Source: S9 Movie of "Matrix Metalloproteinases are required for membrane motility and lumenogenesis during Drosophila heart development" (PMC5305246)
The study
The authors film and stain Drosophila embryos in which the two fly matrix metalloproteinases, Mmp1 and Mmp2 (enzymes that cut extracellular matrix), are removed, lowered or raised, and examine how the embryonic heart forms. Heart cells (cardioblasts) lie in two rows, one on each side of the embryo, and normally migrate together towards the dorsal midline.

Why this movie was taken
It tests lowering Mmp2 by RNAi (UAS-mmp2-RNAi) with mef2-GAL4, which drives expression in heart and body wall muscle cells but not in the amnioserosa or ectoderm. Knockdown embryos were raised at 29°C. Green: tup-GFP, a nuclear marker for cardioblasts; red: Moesin-mCherry, which binds actin and is driven by mef2-GAL4. Live confocal dorsal view, one panel, posterior to the right. Each frame is a Z projection of a 20–30 µm stack (1 µm steps), one per minute, 0 to 29 min on the printed clock. Scale bar 25 µm.

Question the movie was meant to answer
With Mmp2 RNAi expressed in the cardioblasts themselves, how do the cell rows, their leading edges and their movement behave over this period?

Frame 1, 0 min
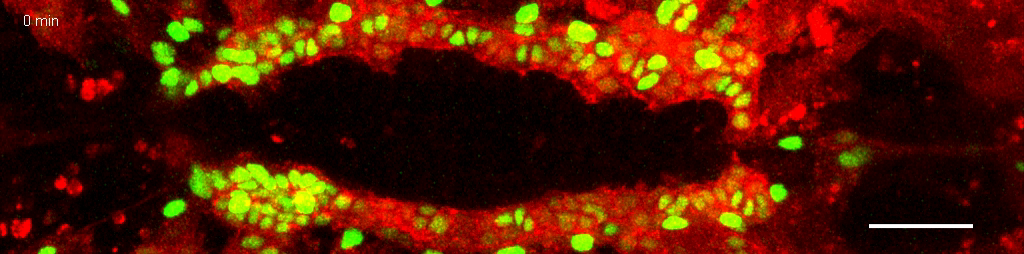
The embryonic heart is assembling from two bilateral rows of cardioblasts, which are still apart and mid-migration. Normally each row advances as a cohesive sheet toward the dorsal midline, coupled to the overlying ectoderm as it closes over the amnioserosa. The cardioblasts extend actin-rich protrusions from their leading edges, and the rows then meet, adhere and enclose a lumen. Mmp2 cuts the extracellular matrix that these cells touch and signal through. Here mef2-GAL4 drives the RNAi in the cardioblasts and body wall muscles, so the test is whether the migrating cells need their own Mmp2.

The rows bow around an eye-shaped gap about 38 µm across at its widest, narrowing to roughly 15 µm posteriorly. There one row already rises to a pointed, actin-rich peak facing the lone tip cell of the other. The gap is probably spanned by amnioserosa, dark because mef2-GAL4 is not active there. Both rows are continuous, so the knockdown has not prevented cardioblasts from being specified or assembled into rows, though the posterior part of one row is a wedge with nuclei several deep. Moesin-mCherry shows actin reaching the leading edge, which is uneven: mostly smooth stretches with a few short, pointed projections of a few micrometres. The larger, brighter tup-GFP nuclei set back from the edge are probably pericardial cells, and the dense anterior cluster may include lymph gland precursors. One frame cannot show whether the projections are active or the rows are advancing.

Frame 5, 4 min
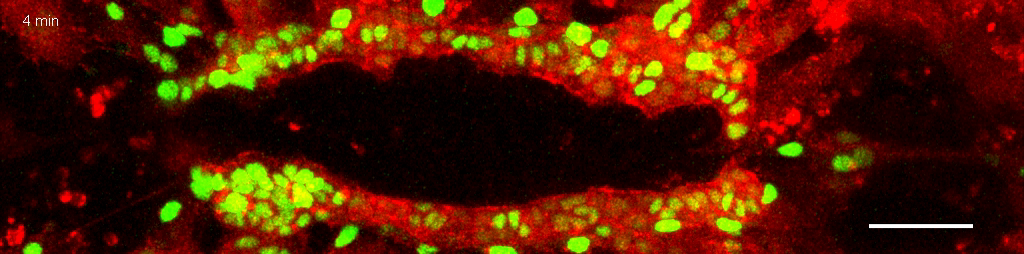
Both cardioblast rows are still closing, so lowering Mmp2 in these cells has not stopped migration. The widest part of the gap has narrowed by about 1.5 µm, from 38 to just over 36 µm, or roughly 0.4 µm per minute for the two edges combined. Cell bodies move with the leading edges: mid-row nuclei advance about 2 µm in one row and 0.7 µm in the other, so the rows are translating whole and there is no sign that their fronts stretch ahead first.

The rows move as continuous sheets, with neighbours keeping their order and no cell breaking away. The lone cardioblast at the posterior end of one row shifts some 2–3 µm toward the midline, still attached to its neighbours.

The pointed actin projections are active: they appear, change shape and flatten within a minute or two, but stay short and scattered along mostly smooth fronts. Reduced adhesion to uncut matrix could limit them, but normal cells at this distance might look similar. Dorsal ectoderm closure may also be carrying the rows.

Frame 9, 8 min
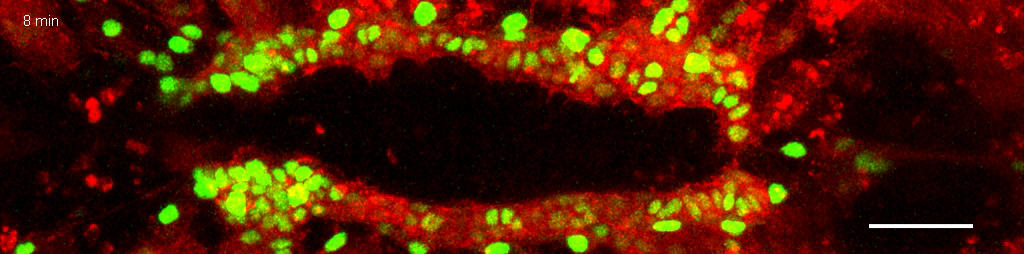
Closure continues but slows. The widest gap has shrunk by only about 1 µm, to roughly 35 µm, though four minutes is too short to call this a stall. Both rows remain unbroken. Mid-row nuclei have advanced about 0.5 µm in one row and hardly at all in the other, again much like their edges, so cell bodies and fronts slow together.

At the posterior end, the cardioblasts' pointed peak still faces the lone cell opposite, and by 7–8 min its tip looks like a thin Moesin-mCherry strand reaching that cell. Signal across this narrow space is no stronger than at 2–4 min, so a new contact is uncertain. It is probably a tentative protrusive contact, which could later help zip the rows from this end; overlap in the projection could mimic it.

The posterior half of one row's front becomes more finely fringed with actin, but its projections remain short, so Mmp2 knockdown here has not abolished protrusion. Anterior tup-GFP nuclei dim and partly recover, probably through depth shifts. Nearby bright nuclei move about 1 µm toward the midline.

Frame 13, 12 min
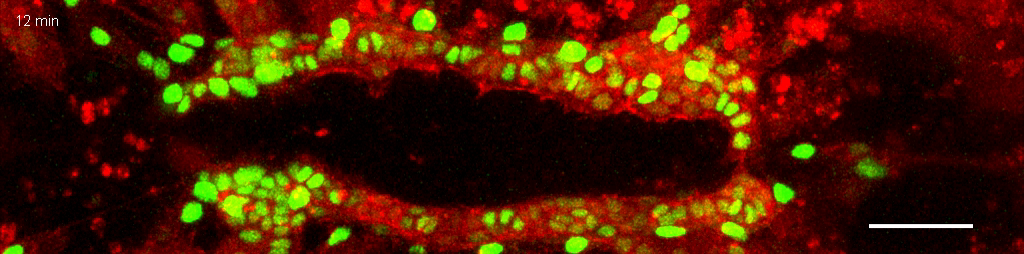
The heart rows close faster again, and the advance is lopsided. The widest gap narrows by about 2.5 µm, to roughly 33 µm, or 0.6 µm per minute. Nearly all of this comes from one row, whose mid-row nuclei and large flanking nuclei move about 2 µm toward the midline with its leading edge. The opposite row's mid-row nuclei hardly move and its posterior nuclei back away by about 1 µm. The shared movement suggests the tissue is translating as a unit, perhaps partly carried by closing ectoderm; embryo drift may exaggerate the asymmetry, though it cannot narrow the gap.

By 11–12 min the advancing row's posterior half has a brighter Moesin-mCherry rim with fine, short spikes. Its cardioblasts are probably concentrating actin there despite Mmp2 RNAi, though the anterior stretch remains scalloped.

The posterior actin bridge persists and its weakest point brightens by about 40% at 12 min, making chance overlap less likely. The cells it links come at most 1–2 µm nearer, so zipping is not established. One isolated tup-GFP cell moves some 5–6 µm to the edge of the anterior cluster; its identity is uncertain.

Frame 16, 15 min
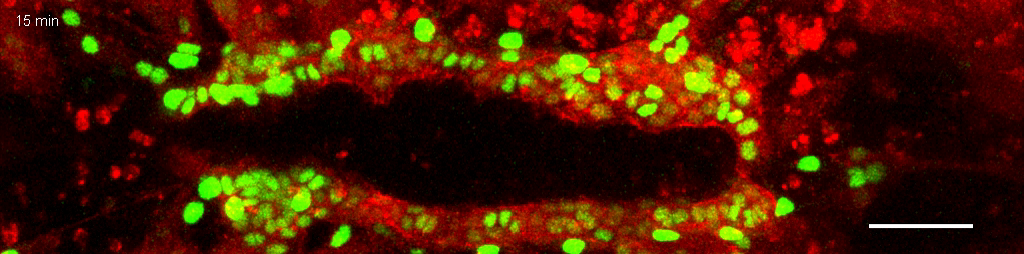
The rows keep closing at about 0.6 µm per minute, as fast as at any time so far, but unevenly, and part of the apparent asymmetry is probably the whole embryo drifting. One row's cardioblasts and flanking nuclei shift about 2–2.5 µm toward the midline, while the posterior half of the opposite row backs away by up to about 1 µm. A detached nucleus behind the heart moves the same way as both, which strengthens the drift explanation. The gap itself, which drift does not affect, narrows from about 33 to 31 µm at its widest and by less than 1 µm posteriorly.

The cardioblast at the posterior tip lengthens toward the opposite row and separates slightly from the neighbour behind it. It is probably being stretched through the persistent actin bridge, since nuclei on either side of that bridge come barely closer, so zipping remains unproven.

In the advancing row, the posterior front loses much of its spiky fringe and becomes a smoother, still actin-rich rim by 13 min. Farther anterior, one pointed projection between scallops lasts throughout, so not all are short-lived; it may mark a local attachment.

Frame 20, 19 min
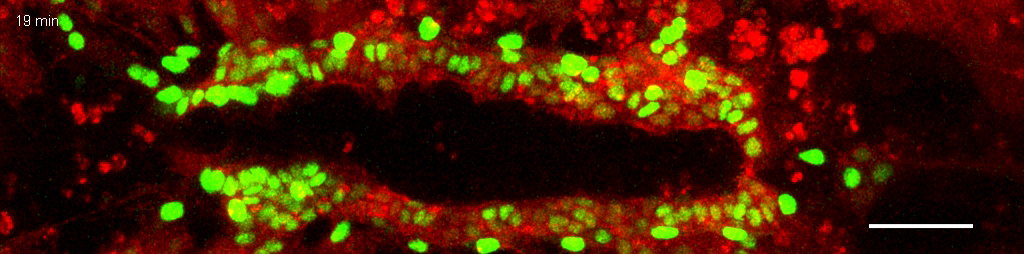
The cardioblast rows are still closing, but more slowly: the widest gap shrinks by only about 1–1.5 µm, to roughly 30 µm. The lopsidedness has reversed, since the row that had stood still or backed away now moves toward the midline by about 1.5 µm mid-row and 0.5 µm posteriorly, while its partner hardly moves. This reversal supports the view that drift exaggerated the earlier asymmetry.

At the posterior tip, the lengthened cardioblast relaxes. Between 17 and 19 min its nucleus rounds up and moves about 1 µm back, away from the opposite row. The actin bridge persists, so the contact holds without yet drawing the rows together.

In the scalloped row, spikes sharpen briefly at 16 min, then the posterior actin rim becomes more diffuse. The other row's edge stays smooth. Protrusion is thus intermittent, with little sustained advance, although this could be the normal pace at this stage.

The isolated tup-GFP cell that had reached the anterior cluster turns back, moving over 4 µm forward while the cluster stays put, so it is moving on its own. The bright Moesin-mCherry clumps shifting behind the heart are probably haemocytes carrying engulfed material, not straying cardioblasts.

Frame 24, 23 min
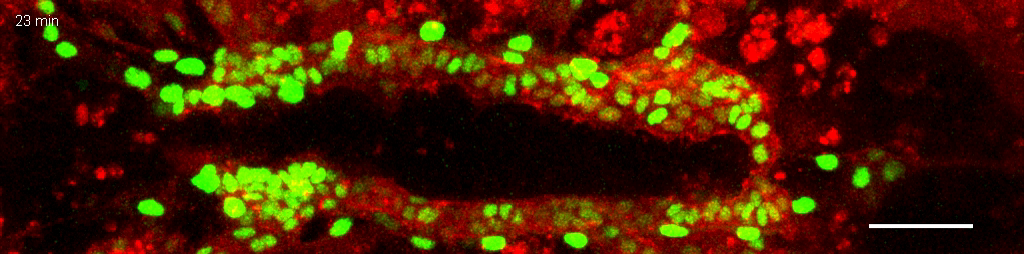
The cardioblast rows keep creeping together, and the tissue also lengthens slightly along its head-to-tail axis. The widest gap loses about 1.5 µm, to roughly 28 µm. The scalloped row does most of the advancing in its posterior half, about 1 µm, while mid-row the smooth-edged row contributes more. Cardioblasts and flanking nuclei at the posterior end shift about 2–4 µm backward and mid-row nuclei mostly less than 1 µm, while anterior nuclei of the scalloped row move slightly forward. Uniform drift would not produce this gradient, so the embryo is probably stretching or changing shape around the heart. The isolated tup-GFP cell travels another 6 µm forward, far more than its neighbours, so it is migrating independently.

The tip cardioblast keeps its place in the chain and its actin bridge. Its nucleus now sits about 1 µm nearer those opposite, reversing the earlier retreat, but that is too little to establish zipping.

Fine actin spikes return along the scalloped row's posterior front from about 21 min, while the long-lasting anterior projection becomes blunter, so any attachment there was probably temporary. Knockdown cells can thus restart protrusion, yet this brings little extra advance.

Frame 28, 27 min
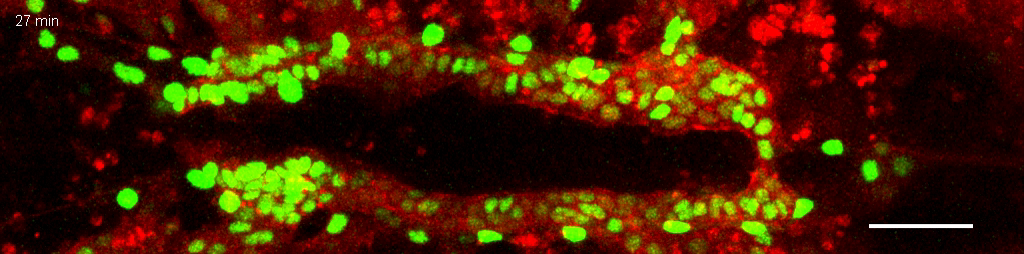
The leading edges of the heart rows make little further net progress: the lower-activity, smooth-edged row and its flanking nuclei move about 1.5 µm toward the midline, but the posterior half of the scalloped row retreats by about 1 µm. The widest gap therefore stays near 28 µm, although mid-row nuclei on the two sides still come about 1.5 µm closer, so there the fronts lag behind the cell bodies. The detached nucleus behind the heart shifts about 3.5 µm in the same direction, mostly after 25 min, so whole-tissue drift or deformation probably explains much of this. Posterior nuclei also move 1–2 µm backward while some anterior ones move forward, so the lengthening continues. The isolated tup-GFP cell moves over 5 µm farther forward, away from the anterior cluster.

Spikes along the scalloped row's posterior front fade after 24 min, leaving a smoother, actin-rich rim. This second loss of the fringe strengthens the view that protrusion is intermittent and poorly converted into advance. Weakened traction on uncut matrix could explain that, but so could resistance from tissues above.

The tip cardioblast stays in its chain and linked by Moesin-mCherry to the opposite row, yet the nuclei across the bridge come no closer. The contact is stable, but zipping is still not visible.

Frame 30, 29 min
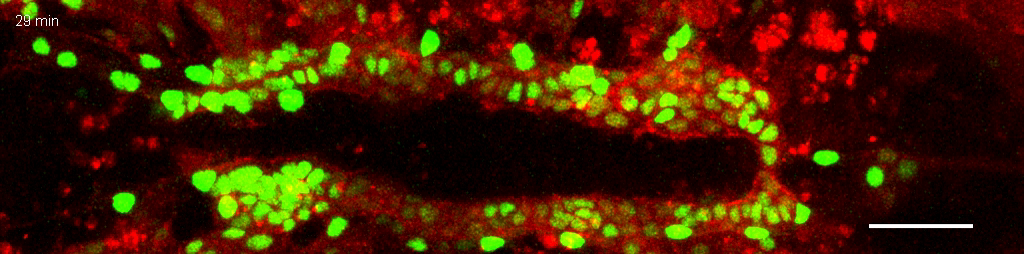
The heart ends this period unclosed, with both cardioblast rows intact and still far apart. The scalloped row and its flanking nuclei move about 1.5–2.5 µm toward the midline while the opposite row backs away by roughly 1–1.5 µm, mostly in the last minute. The detached nucleus behind the heart shifts the same way, reversing its previous direction, so this is largely whole-tissue drift. After allowing for it, the widest gap narrows by at most 1 µm, to about 27 µm, and the posterior gap barely changes.

A short pointed projection and a ragged actin fringe reappear on the scalloped row's posterior front by 29 min, so protrusion is still cycling. The tip cardioblast moves with the tissue, and its Moesin-mCherry bridge holds without visible zipping.

Over 29 min, cardioblasts with Mmp2 knocked down kept cohesion, sparse protrusions and slow migration. Mid-row nuclei on the two sides came about 12 µm closer, fairly steadily at 0.4 µm per minute with brief pauses. In other embryos, normal cardioblasts migrate at about 23 µm per hour (PMC13227416), or nearly 0.8 µm per minute for two rows, so this pace is probably reduced, though a stage-matched control is needed to blame excess matrix.

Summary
Two rows of cardioblasts migrate toward the dorsal midline, where they normally adhere and enclose the heart lumen. Each row moves as a cohesive sheet, driven partly by its own actin protrusions and probably carried partly by the closing ectoderm. With Mmp2 RNAi in these cells, both rows stay continuous and neighbours largely keep their order, though one row's posterior part is a wedge several nuclei deep. The widest gap falls from about 38 µm at 0 min to 35 µm at 8 min, 31 µm at 15 min, 28 µm at 23 min and 27 µm at 29 min. Closure is fastest between 8 and 15 min, about 0.6 µm per minute, and the edges nearly stall after 23 min, while mid-row nuclei converge at a fairly steady 0.4 µm per minute. The eye-shaped gap becomes a more parallel slot, still open at the end. Short Moesin-mCherry spikes come and go on one row's posterior front, while the other edge stays mostly smooth. A pointed actin peak at the posterior tip, present from the start, looks like a thin bridge by 8 min, brightens at 12 min and persists. Intermittent drift exaggerates the advance or retreat of individual rows, and the heart region lengthens along the head-to-tail axis, most clearly after 19 min.

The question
The movie answers this partly. Cardioblasts expressing Mmp2 RNAi remain in unbroken rows, protrude and migrate, but sparsely and slowly. In the study's wild-type movie both edges carry many more projections, at least twice as many along the same length of edge, and the widest gap falls from about 28 to 10 µm in 29 min. There, mid-row nuclei on the two sides converge at 0.6 µm per minute against 0.4 here; the mmp2 mutant movie also gives 0.4. Elsewhere, normal cardioblasts moved at about 23 µm per hour per cell (PMC13227416), and about 41% of the normal leading edge was active, against 12% without βPS integrin (PMC3305622). So the knockdown resembles the mutant: protrusion and pace are reduced while cohesion is largely spared, as weakened traction on uncut matrix would predict. The movie cannot prove that lowered Mmp2 is the cause: these are single embryos, the wild type starts with a narrower gap, there is no measure of knockdown and no matrix label, and ectoderm closure could also set the pace.

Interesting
1. The posterior-tip cardioblast ends nearer the cells across the actin bridge, with nuclei closing from roughly 12 to 8 µm, mostly before 23 min. The posterior rows as a whole converge by about 8 µm, so general closure could explain this without zipping. Confidence is moderate; cutting the bridge with a laser and watching for recoil would test tension.

2. Posterior nuclei shift backward by about 3–7 µm, most at the tip, while anterior nuclei of the scalloped row move about 2 µm forward. The embryo or heart region may be lengthening, which could help turn the eye-shaped gap into a slot. The movement is clear but its cause is not; tracking ectoderm and heart together, in controls too, would help.

3. One row protrudes in bursts while its partner stays smooth, whereas both wild-type rows protrude. The rows may differ in local matrix or tension, or tilt may hide spikes. Confidence is low; level imaging of many embryos with labelled matrix and integrin would distinguish these.

4. An isolated tup-GFP cell approaches the anterior cluster by 12 min, then turns and travels about 17 µm forward after 15 min, while the cluster stays put. It is probably migrating by itself; its identity is unknown, and a lineage marker would settle it.

